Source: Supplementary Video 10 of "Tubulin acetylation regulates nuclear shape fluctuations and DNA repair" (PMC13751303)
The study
The authors damage the DNA of cultured human RPE-1 retinal epithelial cells with drugs or radiation, and test how cytoplasmic microtubules, tubulin acetylation and the intermediate filament protein vimentin relate to nuclear mechanics, movement of DNA double-strand breaks and repair.

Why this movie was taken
It compares break movement across treatments. Cells express 53BP1–RFP (grey), whose bright foci mark double-strand breaks. All had 24 h of cisplatin. One nucleus per panel: (i) control siRNA; (ii) siRNA against αTAT1, the enzyme that acetylates tubulin; (iii) siRNA against vimentin; (iv) siRNAs against vimentin and αTAT1; (v) vimentin siRNA plus nocodazole, which depolymerises microtubules. The sixth panel is empty. Spinning-disk images every 30 s for 10 min (21 frames). No clock is printed; the scale bar's length is not stated for the movie. Whether whole-nucleus drift was corrected here is not stated.

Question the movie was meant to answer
How much do 53BP1 foci move over 10 min in each of the five conditions, and do the conditions differ?

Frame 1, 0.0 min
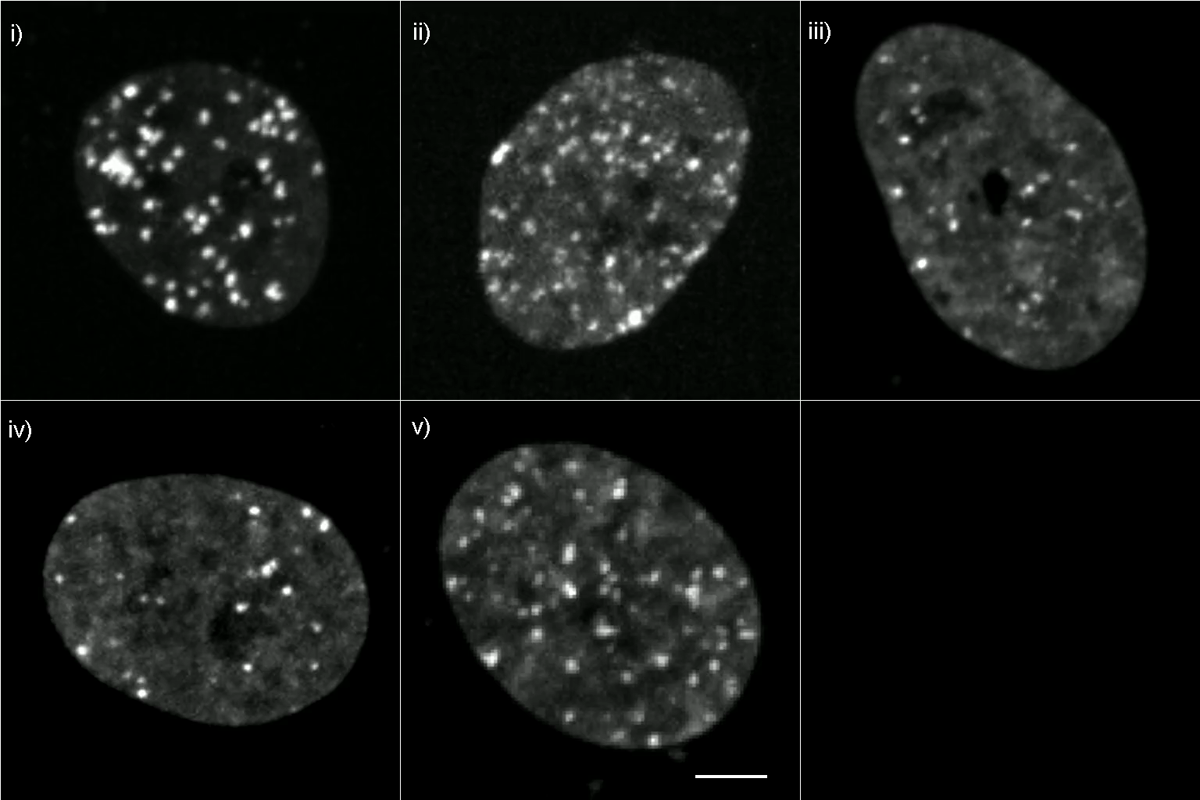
Each nucleus is responding to DNA damage inside a cytoskeleton that this movie does not label. Cisplatin crosslinks DNA, and in other work replication forks that meet crosslinks can collapse into double-strand breaks. 53BP1 binds the modified histones around breaks and helps govern the choice of repair pathway, so each focus marks a stretch of damaged chromatin that can be followed as it moves. That chromatin jiggles thermally and through nuclear ATP-dependent activity. Microtubules may add force from outside, through LINC complexes or by pressing on the lamina, while vimentin forms a cage that probably cushions the nucleus. Removing αTAT1, vimentin or both, or depolymerising microtubules in vimentin-depleted cells, asks which of these parts sets break mobility.

After 24 h of cisplatin, all five nuclei already carry foci. The control has many bright foci, some crowded together, over a dim nucleoplasm. The αTAT1-depleted nucleus has a similar number, mostly weaker, over a brighter unbound pool. The vimentin-depleted and doubly depleted nuclei each show about half as many, and vimentin loss plus nocodazole nearly as many as the control. Dark, probably nucleolar regions exclude 53BP1, but a sharp-edged central hole in the vimentin-depleted nucleus is as dark as the surroundings and may instead be an envelope invagination. With one nucleus per condition and unknown expression levels, these differences cannot be assigned to treatment, and mobility cannot yet be judged.

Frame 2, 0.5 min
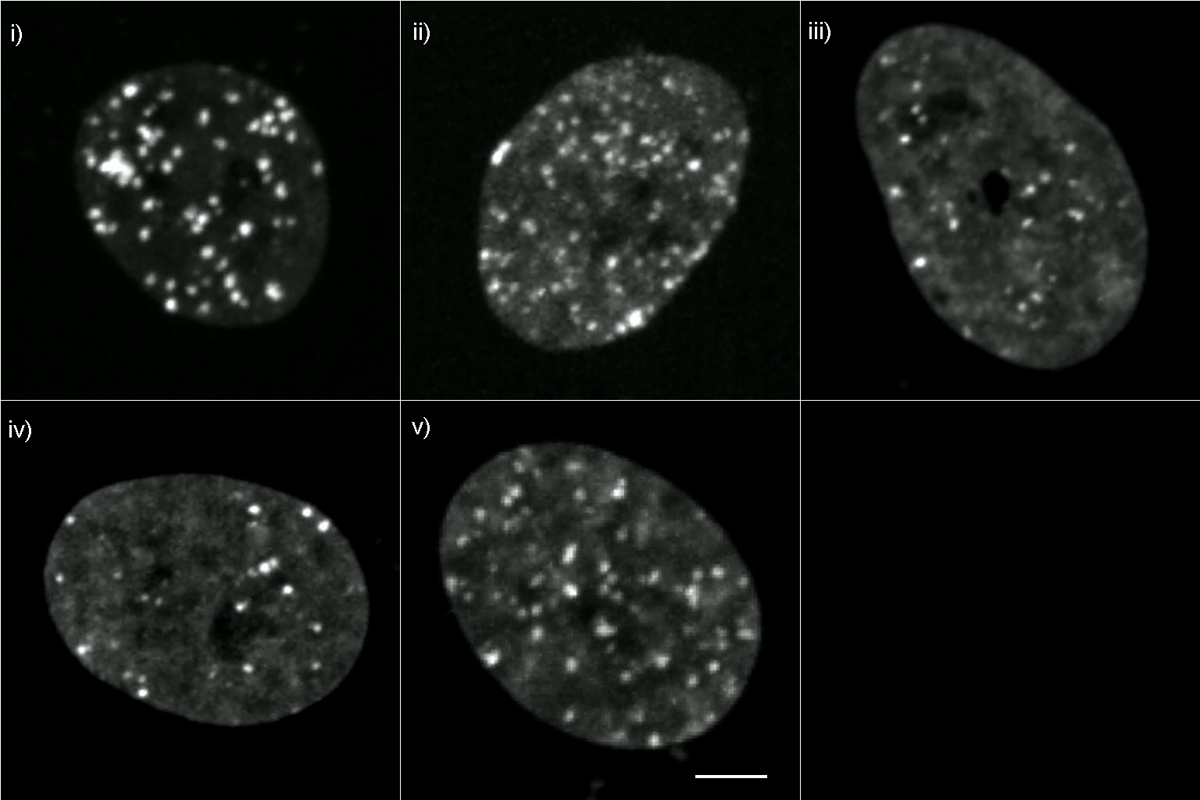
Over these 30 s, the damaged chromatin holds its arrangement in all five nuclei: almost every 53BP1 focus can be matched to itself, neighbours keep their spacing, and most shifts are smaller than a focus is wide. This fits breaks embedded in a long, crowded polymer. Each site can jiggle locally, but its flanking chromatin, and for peripheral foci perhaps lamina attachment, restrains it. In other work, chromatin sites typically explore only a fraction of a micrometre on this timescale.

The nuclear outlines and the dark, probably nucleolar regions also stay put, so no nucleus shows strong deformation or internal rearrangement. The many weak foci of the αTAT1-depleted nucleus, and a few faint ones in the doubly depleted nucleus, change in brightness or sharpness. Small movements through the focal plane or noise could explain this as easily as 53BP1 exchange, so it is not evidence of repair. One interval does not separate the conditions; differences in mobility would have to build up over later frames.

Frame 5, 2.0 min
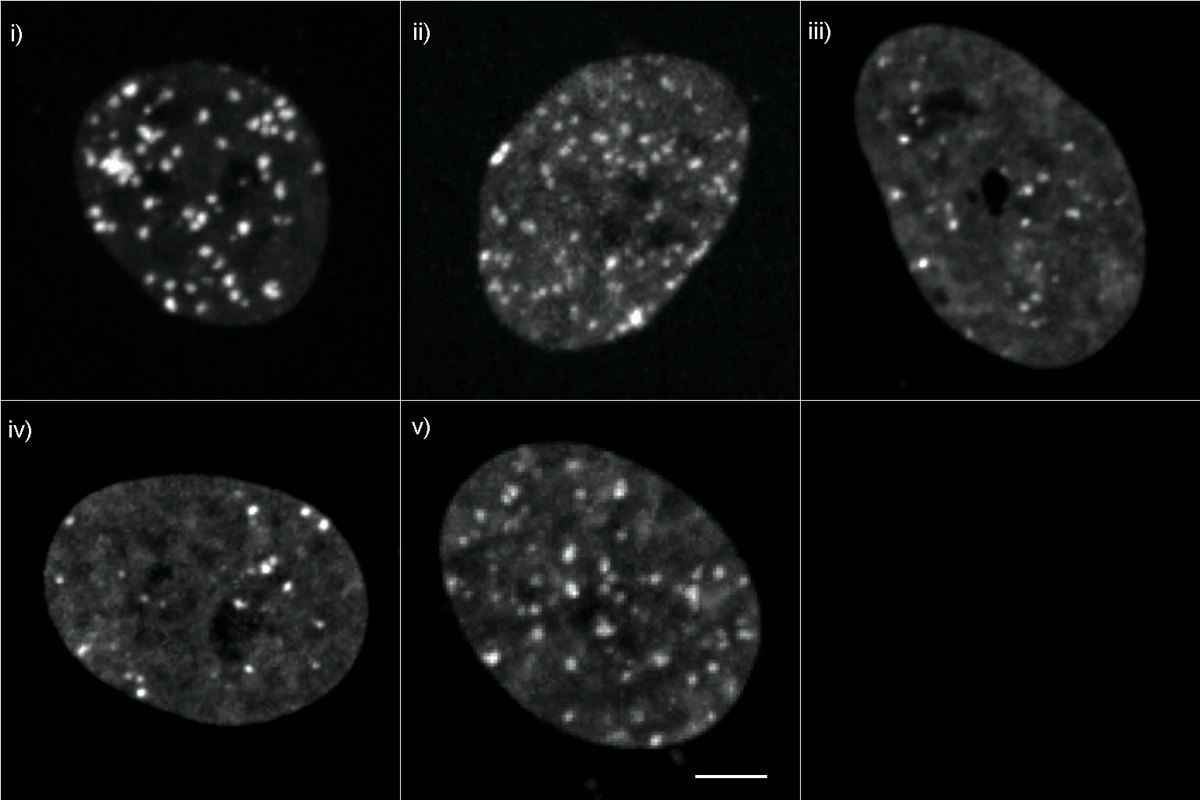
Damaged chromatin in all five nuclei is still moving within tight limits. Over these 90 s nearly every 53BP1 focus stays traceable, and the usual shift is well below a focus width. Neighbours move partly independently: in the doubly depleted nucleus a tight group of foci beside the dark, probably nucleolar region changes its spacing slightly, and in the vimentin-depleted nucleus a focus near the envelope shifts slightly while others hardly move. Independent shifts like these suggest local chromatin jiggling, since whole-nucleus drift would carry all the foci together. The bright peripheral foci of the αTAT1-depleted nucleus hold their places, perhaps restrained by nearby lamina-bound chromatin.

With vimentin depleted and microtubules targeted by nocodazole, one elongated central focus looks slightly more compact, which could reflect turning or axial movement rather than break clustering. No bright central focus there gains signal; like the other nuclei, it dims by several percent, which fits bleaching rather than loss of 53BP1 from breaks. No condition is clearly more mobile by eye; that needs tracking of many foci relative to their nucleus.

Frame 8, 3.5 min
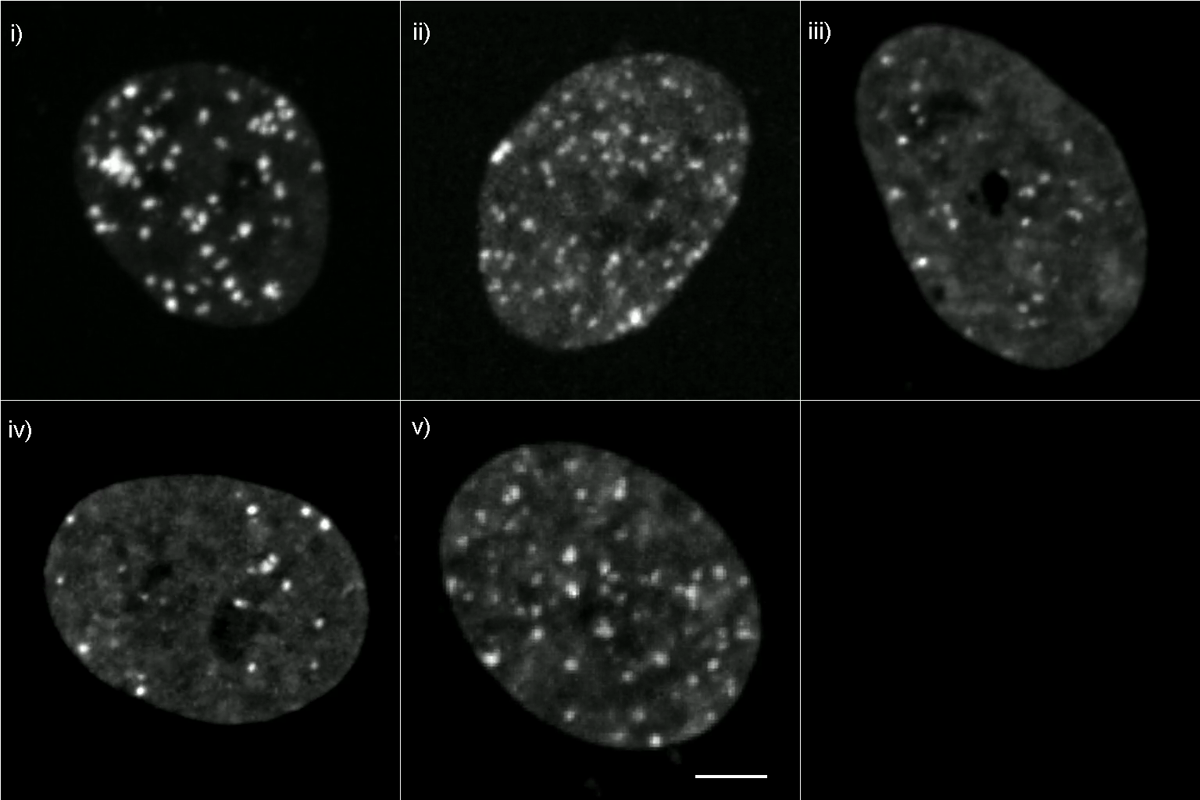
Damaged chromatin stays confined in every nucleus. After 3.5 min most bright 53BP1 foci still keep their neighbours, so movement has not added up into long-range travel, as expected when flanking chromatin keeps pulling each break back. The tight group near the dark, probably nucleolar region of the doubly depleted nucleus is a slanted, touching pair with a fainter neighbour. Its tilt fluctuates back and forth between frames while nearby bright foci move little, which supports local jiggling.

The αTAT1-depleted nucleus looks the most changeable because many of its interior foci are weak and flicker near the noise. Its overall pattern changes no faster than before, its dark, probably nucleolar patches stay equally deep, and its bright edge foci hold, so nothing here requires a tilt, a chromatin rearrangement or break turnover. Mean 53BP1 signal has by now fallen by about 14 to 21% in all five nuclei, with the focus pattern kept. A similar decline in every condition fits bleaching, and makes the fading of weak foci a poor sign of repair. The conditions still cannot be ranked by eye.

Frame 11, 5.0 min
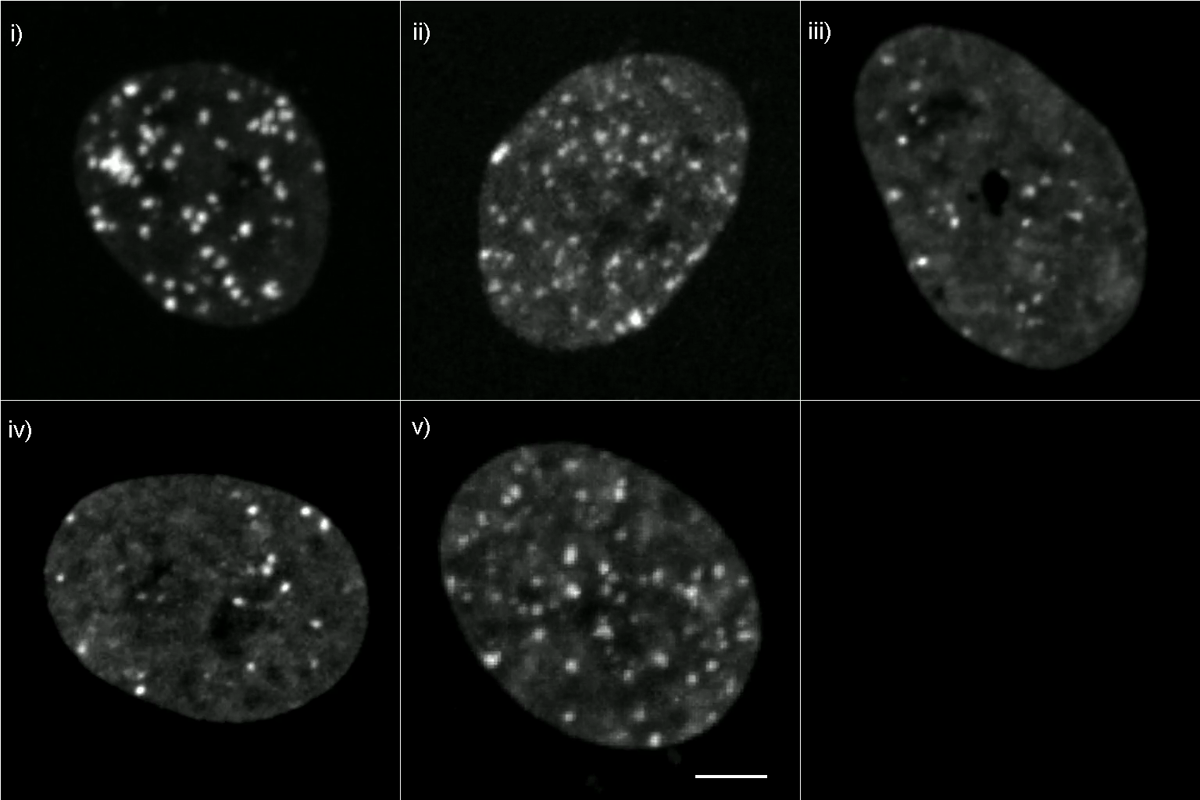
Damaged chromatin is still rearranging locally without long-range travel, even halfway through the recording. The clearest case is the doubly depleted nucleus: the touching pair of 53BP1 foci above the dark, probably nucleolar region begins to swing more upright, from a tilt of about 30 to 35° to the nuclear long axis at 3.5 to 4.0 min to about 63° at 5.0 min, while nearby bright foci shift far less. The nucleus itself does not turn by even one degree, so the swing is local. It could come from the two breaks moving independently or from the pair turning as one body, and a turn in depth could contribute. It is not evidence of a focus splitting, because two lobes were already visible at the start.

The same nucleus has also begun to draw in along one side: its lower-left envelope has retreated by about a third of a focus width since the start, while the opposite side holds. The αTAT1-depleted nucleus keeps its bright edge foci and dark patches, while its weak interior foci flicker between frames, as expected near the detection limit. The control, vimentin-depleted and nocodazole-treated nuclei largely keep their focus patterns and outlines. One pronounced local rearrangement in one nucleus does not rank the treatments.

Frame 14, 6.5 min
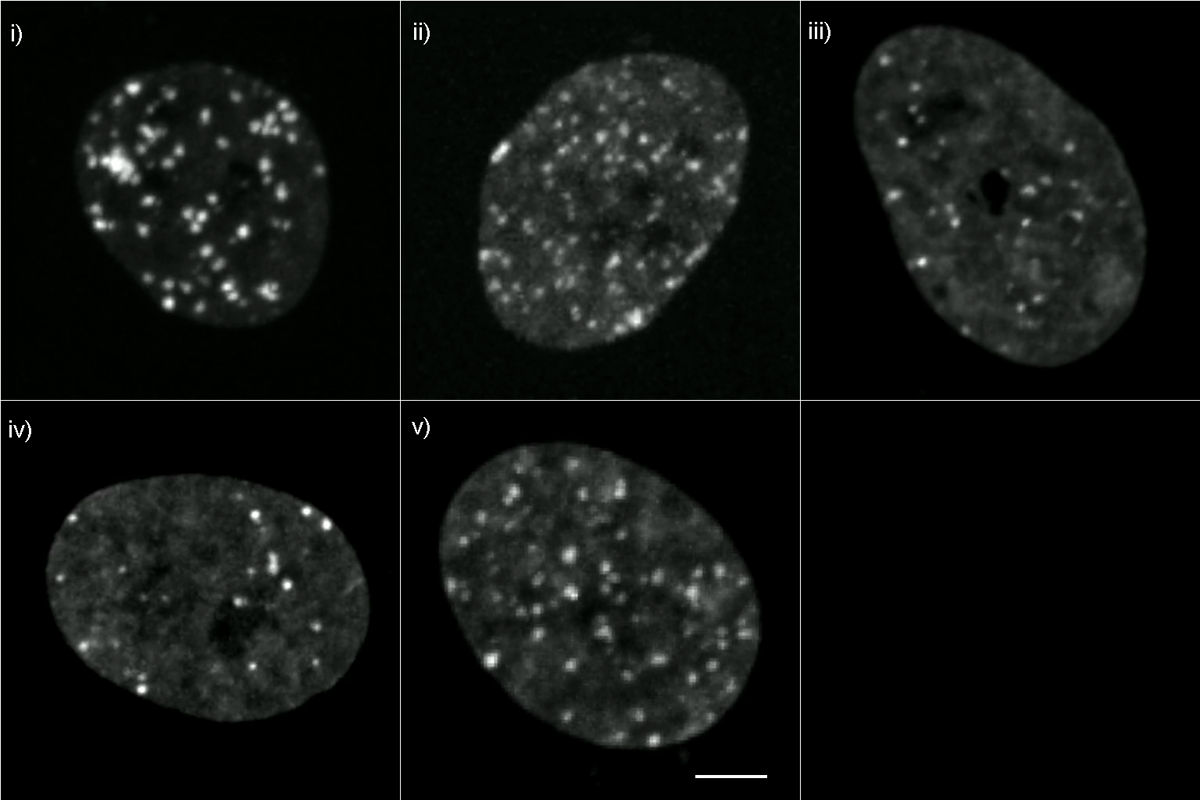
Damaged chromatin keeps rearranging over short distances, and breaks packed close together show it best. In the doubly depleted nucleus, the paired foci above the dark, probably nucleolar region finish their swing into an upright column, about 83° to the nuclear long axis. In the control, a lobed 53BP1 body near the lower nuclear edge, notched from the start, shows its third lobe most separately at 6.5 min, so it probably holds several neighbouring repair sites. Looser in one nucleus and aligned in another suggests chromatin wandering rather than steady clustering, though tilting through focus could alter both groups.

Whole nuclei also move. The control turns by about 1.3° in its plane, carrying its foci with it, so part of their apparent motion is rotation. The doubly depleted nucleus does not simply drift: its lower-left envelope lies about half a focus width inside its starting position, carrying an edge focus inward, while the upper-right envelope and its two bright edge foci stay put. That looks like one-sided narrowing or tilt. One upper focus moves inward by about half a focus width while those edge neighbours hold, which drift cannot explain. The elongated central focus of the nocodazole-treated nucleus becomes rounder.

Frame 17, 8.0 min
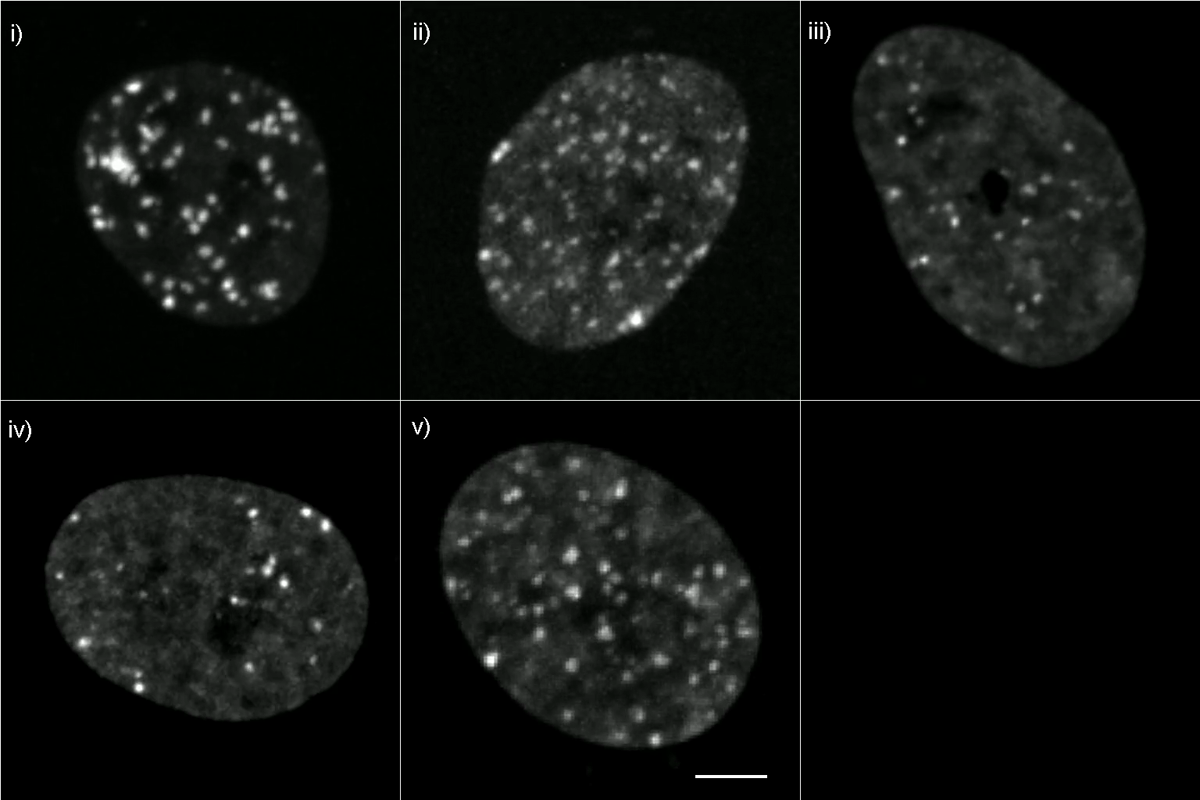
Damaged chromatin mostly wanders without leaving its neighbourhood, but in the vimentin-depleted nucleus a new 53BP1 focus has come into view. It lies about two focus widths from the sharp central hole, is just detectable at 6.5 min and stands three times above its surroundings by 8.0 min, while neighbouring foci keep their brightness. Steady growth over four successive frames is not flicker. It could be 53BP1 gathering on a break, or an existing focus rising into the plane; one plane cannot separate them. In the same nucleus a bright focus near the envelope starts to pull away from a fainter companion at the edge.

In the doubly depleted nucleus, the upright pair of foci leans back over about a minute, to about 60°, as its lower member swings toward the nuclear interior. The pair has leaned one way and partly back, which suggests local fluctuation rather than steady clustering. Most foci of this nucleus also shift slightly the same way, while the upper-right edge pair moves less. That could mean interior chromatin moves coherently while some lamina-associated chromatin is restrained, but slight rotation or tilt would look similar. In the control, the lobes near the lower edge look less separate again. The nocodazole-treated nucleus is not obviously more or less mobile by eye.

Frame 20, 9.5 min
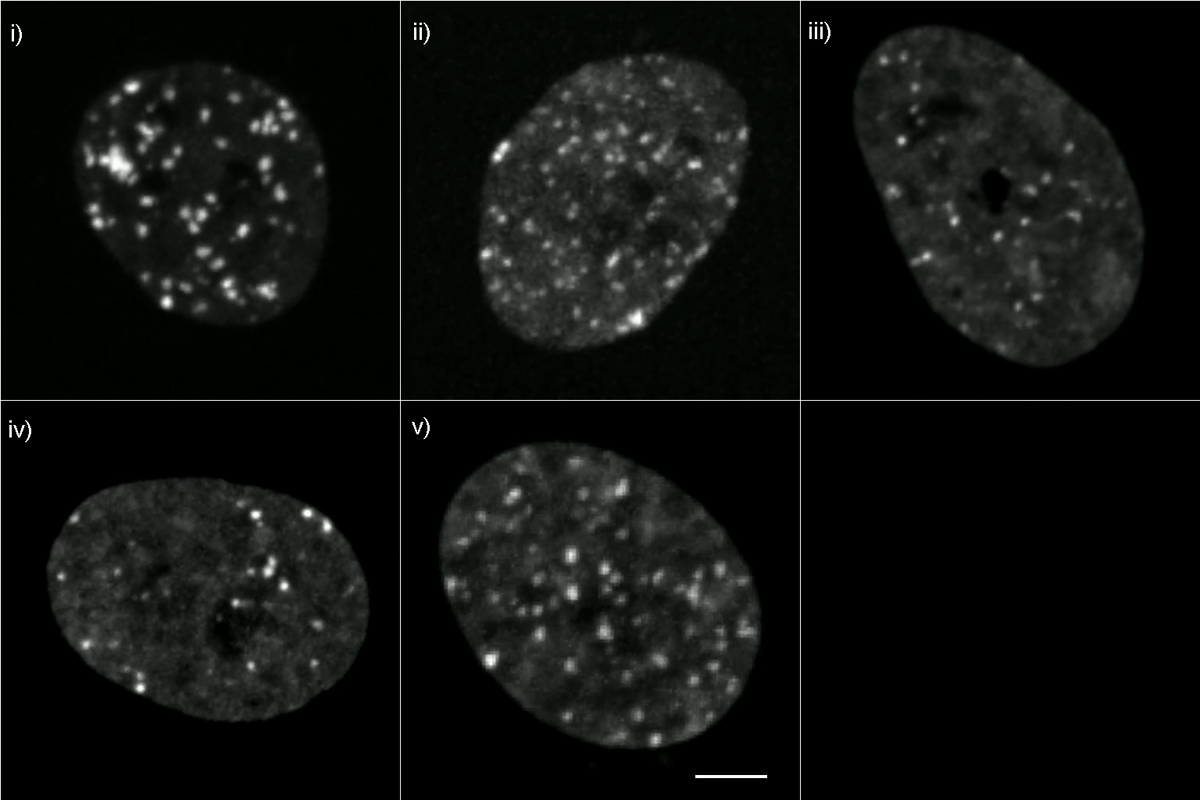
The vimentin-depleted nucleus now shows the most change, while damaged chromatin elsewhere fluctuates around nearly fixed positions. The focus near its central hole keeps brightening to almost four times its surroundings. A second focus beside the bright one near the upper nuclear tip, faint at 8.0 min, becomes clear, and a third emerges on the upper envelope. A bright focus near the opposite edge also separates from its fainter companion, ending most of a focus width from where it began, the largest displacement I can confirm in the movie. Signals rising together at separate places fit a slow tilt or settling that brings other depths into focus. New 53BP1 accumulation is also possible, although established foci keep their relative brightness.

In the doubly depleted nucleus, the 53BP1 group above the dark, probably nucleolar region merges into one elongated body at 8.5 min, then shows separate lobes again by 9.0 min. Such quick reversal fits neighbouring breaks jiggling near the resolution limit. Several foci of this nucleus that had shifted together move part of the way back, while its narrowed lower-left outline stays drawn in. The αTAT1-depleted, control and nocodazole patterns largely hold.

